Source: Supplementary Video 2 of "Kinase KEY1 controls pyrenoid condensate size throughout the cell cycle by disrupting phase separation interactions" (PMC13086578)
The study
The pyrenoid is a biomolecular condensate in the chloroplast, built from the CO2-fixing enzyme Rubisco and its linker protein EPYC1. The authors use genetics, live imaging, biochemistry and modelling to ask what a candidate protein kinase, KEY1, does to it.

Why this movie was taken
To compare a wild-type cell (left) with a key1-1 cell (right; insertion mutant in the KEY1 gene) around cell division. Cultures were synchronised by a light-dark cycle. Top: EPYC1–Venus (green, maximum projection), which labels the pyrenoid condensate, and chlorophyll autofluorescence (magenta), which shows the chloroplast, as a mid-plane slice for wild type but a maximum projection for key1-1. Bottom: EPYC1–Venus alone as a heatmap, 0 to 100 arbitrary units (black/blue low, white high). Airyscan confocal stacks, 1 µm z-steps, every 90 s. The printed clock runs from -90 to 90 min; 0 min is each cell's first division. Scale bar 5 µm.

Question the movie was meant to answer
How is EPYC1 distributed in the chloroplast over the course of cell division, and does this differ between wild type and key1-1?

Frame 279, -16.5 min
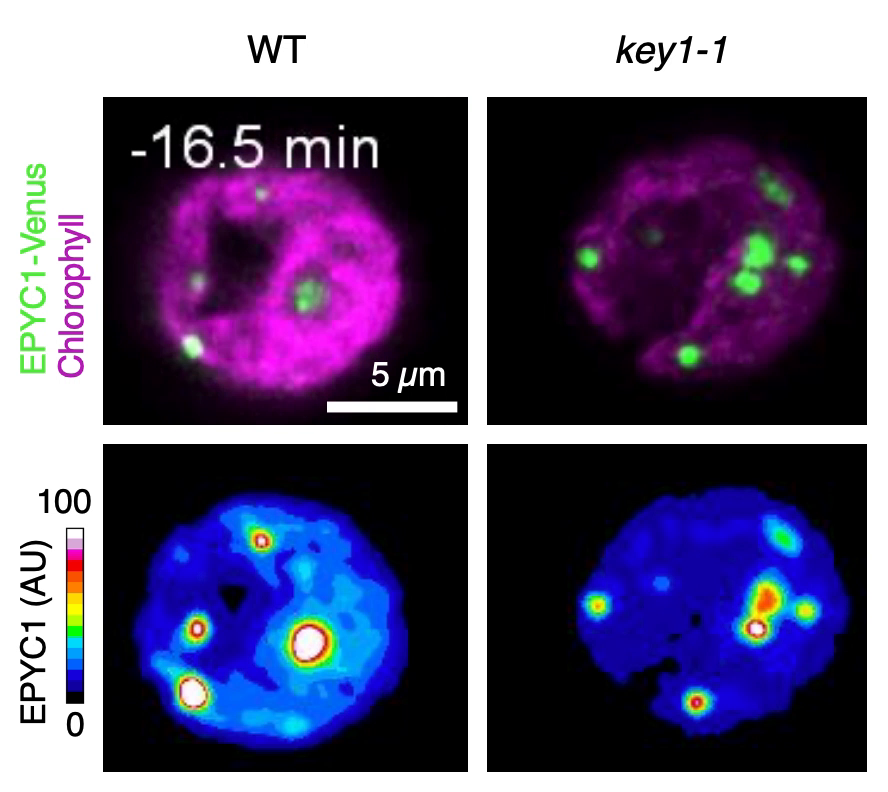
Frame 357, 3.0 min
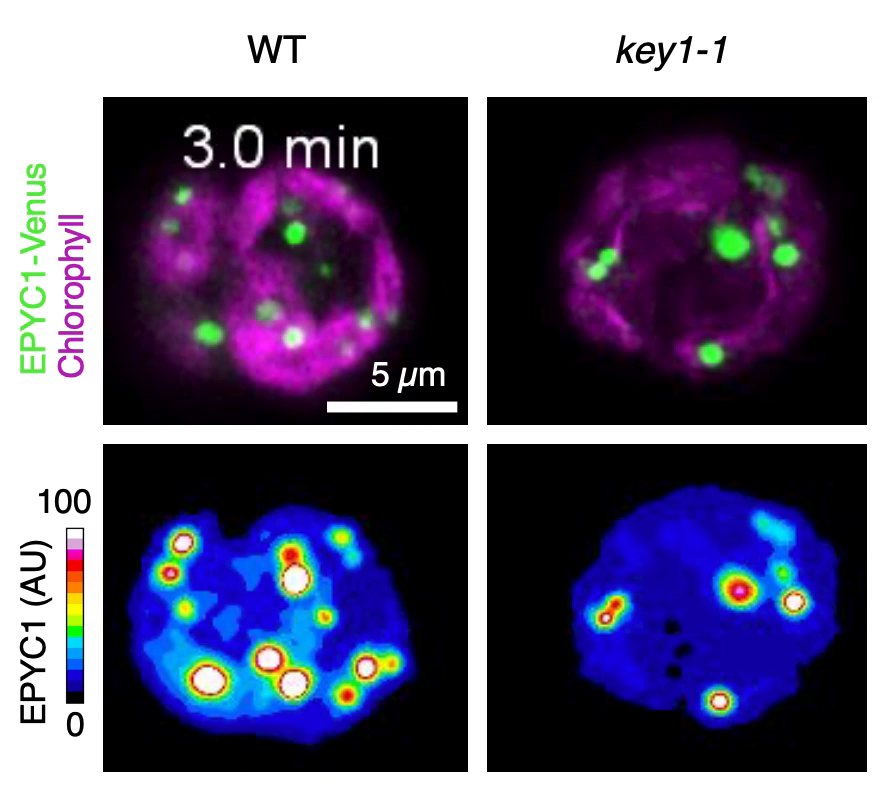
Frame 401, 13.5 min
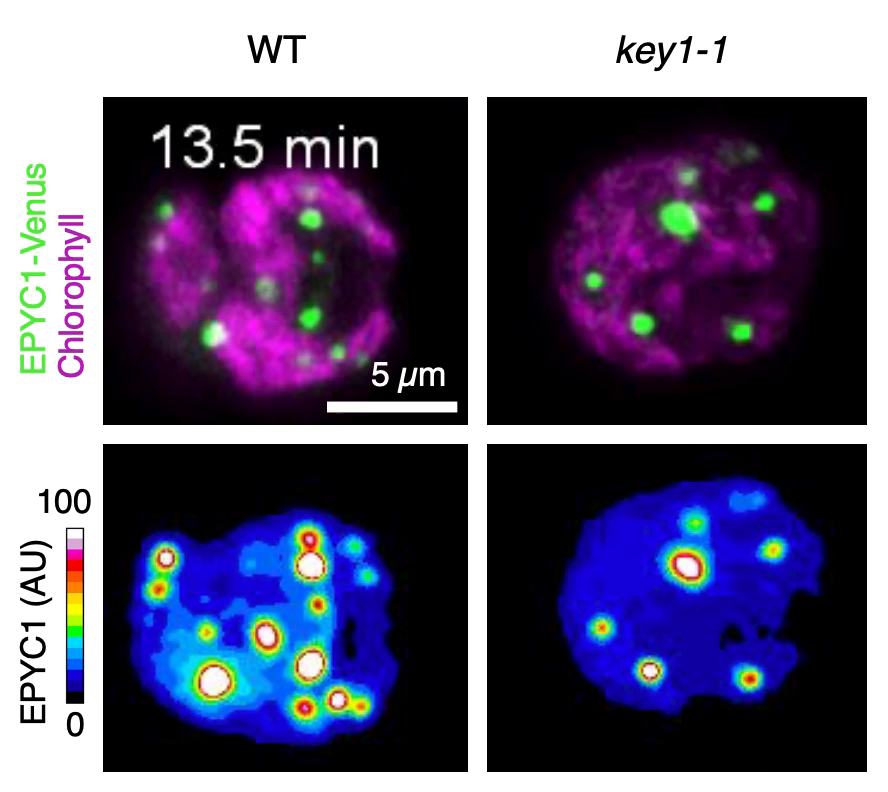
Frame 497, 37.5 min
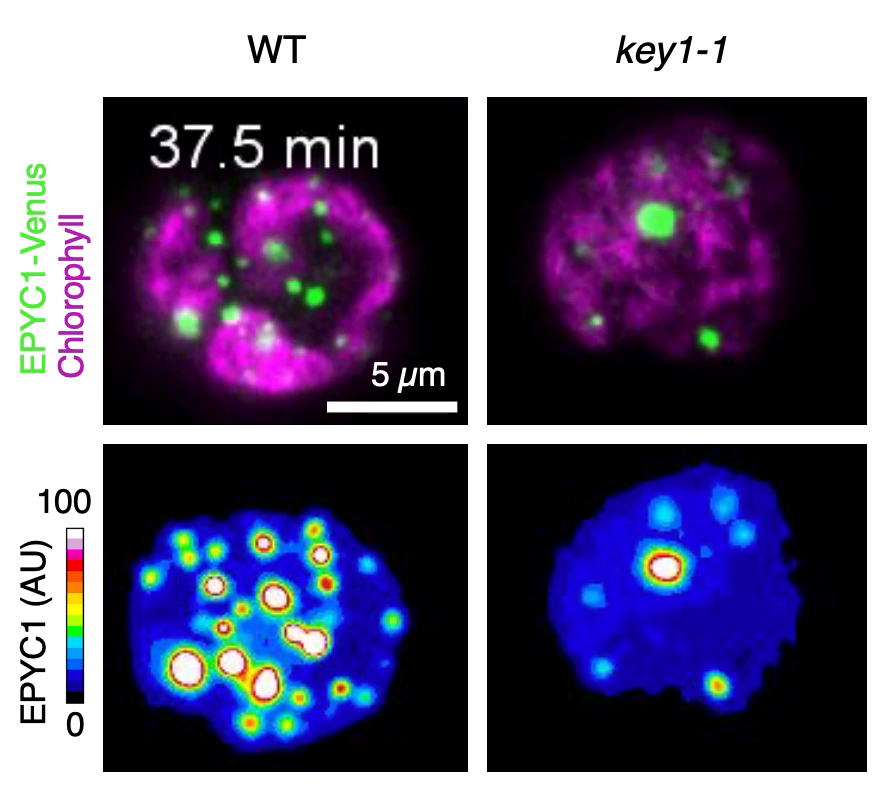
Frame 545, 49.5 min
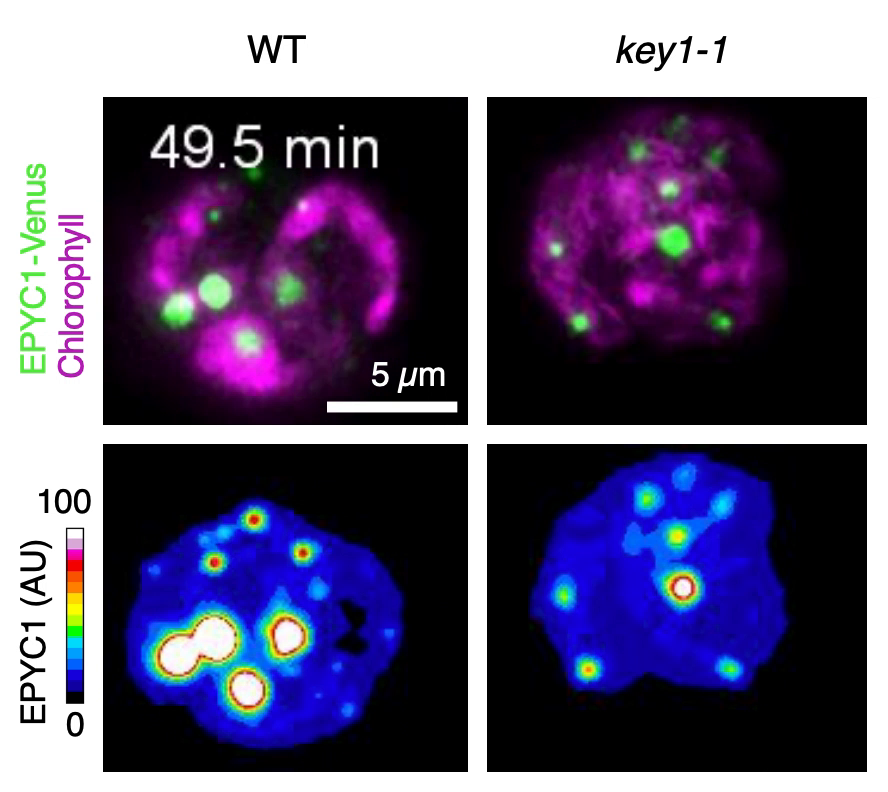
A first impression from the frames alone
Condensates barely coarsen after the first dispersal but coarsen rapidly after the second. Seen: about a dozen condensates formed around 0 to 3 min keep nearly the same number and size until about 18 min, then dissolve. More than 20 foci formed around 33 min collapse to four large ones plus fading specks by 49.5 min. Similar waiting times thus give very different coarsening in one cell. Established: ripening rate depends on exchange through the dilute phase, droplet size and spacing. Inference: coarsening may be gated by the cell cycle, being held back between division rounds and released after the last one. Smaller starting droplets in the second round are a simpler partial explanation.

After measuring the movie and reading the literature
Pyrenoid droplets hold, then coarsen, in one cell
In one dividing algal cell, about fourteen CO2-fixing droplets barely changed for about 18 minutes between two divisions, while about 25 droplets formed around the second division reduced to four large ones in about 20 minutes; across two cells the hold was seen in two of three between-division intervals.

The pyrenoid is a droplet of Rubisco and its linker EPYC1. A cell that divides twice dissolves it twice. The question was whether the small droplets that re-form ripen differently after each dissolution.

The decisive tests cannot be run here: kinase activity or EPYC1 phosphorylation for each round, photobleaching, and three-dimensional counts in many cells. The replication that could be tried is mixed. Both final rounds coarsen (2 of 2, two cells), but only 2 of 3 non-final rounds hold.

In the wild-type cell of this movie the contrast is real. Between divisions, 13-14 droplets persist from about -3 to 15 min, and material stays spread over an effective number of 7.8 and then 7.5 droplets. After the second dissolution 24-25 droplets appear by 36 min, and four large ones plus fading specks remain by about 54 min.

The later droplets start 1.9 times smaller in mean intensity, which would make classical ripening faster. Comparing droplets of the same intensity, 5-40k foci stay at 6-8 in the first window and fall from 16 to 2 in the second, and three other settings agree. Size alone is unlikely to suffice but is not excluded: projected intensity is not volume, and a saturating contrast measure showed similar survival of bright foci. The second window is also not pure ripening. Haze falls while condensed signal rises 1.6-fold, and some droplets touch.

Supplementary Video 4 re-condenses three times. In its middle round small foci do not decline for about 18 min, while larger ones slowly fade. In the last round small foci fall from 22 to 8 as haze drops. In its first round, however, the two largest condensates raise their share from 0.63 to 0.81 within 5 min at high haze, and small foci fall from 12.7 to 7.3. Those two clouds were already present, so regrowth at the old pyrenoid site may contribute (inference). A strict rule that coarsening waits for the last division is not supported.

The mechanism is untested here and is already the source paper's: its model keeps clusters stable at intermediate KEY1 activity and releases ripening when activity falls. It models one pulse and plots condensed fraction. I found no comparison of rounds in the text, figures or peer-review passages examined. A review credits a 2017 study, which I could not open, with ripening-like behaviour.

What is left is a between-round contrast, clear in one cell and partial in a second.

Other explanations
1. Droplet size and available time alone (about 30% as sufficient). Mean focus intensity is 1.9 times higher in window 1, so classical ripening would be roughly twice as slow and then be cut off by the next dissolution (inference). For: only a small loss is predicted in 18 min; contrast-matched bright foci survive about equally in the two windows (a saturating measure). Against: intensity-matched foci differ; Video 4's middle round has small crowded foci that do not coarsen. Not excluded: projected intensity is not volume, and small foci next to growing large ones shrink faster.

2. Net growth from the haze, in part (about 50%). Condensed signal rises 1.6-fold from 33 to 42 min. Against as the whole story: small foci themselves disappear, and continue to after total signal is flat.

3. Fusion or overlap (about 15% as main cause). Lower-left foci touch at 39-45 min; spacing is tighter, 1.1-1.2 versus 1.4 µm. Against: peripheral foci fade in place.

4. Division of foci among more chloroplasts. Would slow the later window, opposite to what is seen.

5. Imaging artefact (under 5%). Mean green is 28-32 during both plateaus, heatmap and merged panels agree, frames advance normally.

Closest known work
Nearest, opened: PMC13086578 (source). Same: stable non-coarsening clusters at intermediate kinase activity, coarsening as it falls. Left as new: the comparison of droplet number and size between the interval before, and the period after, the last division.

PMC12632510 (its preprint; opened at keywords). Same content.

PMC10473226 (review; opened at keywords). Reports Freeman Rosenzweig et al. 2017: multiple puncta appear, small ones shrink and large ones grow to a single pyrenoid, resembling Ostwald ripening. No comparison of rounds in the passages returned. The 2017 paper itself was not found by search, so it could contain this comparison.

PMC8217494 (active coacervates resisting Ostwald ripening; abstract only). Same principle in vitro.

PMC13419457 (kinase-controlled pyrenoid condensates in Nicotiana; abstract only). No algal division.

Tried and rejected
- Single-focus tracking for shrinkage rates: window 1 tracks broke while counts stayed constant.
- Contrast-matched survival: bright foci (at least 8 levels) survived about equally, 8 of 10 versus 7-8 of 10-12. This goes against a difference; the measure saturates, so intensity histograms were preferred.
- "Six large foci to two" in Video 4's first round: over-splitting of two clouds, withdrawn. At the lower cut-off used in a check, foci below 16k there did not decline (28 to 32); with a 2k cut-off they fall.
- Suppl. Video 3 as a repeat: no resolvable foci in sampled frames.
- Scale-bar detection in a check failed, so its areas are not used.
- First reader's "formed around 0 to 3 min": about 10 min earlier.

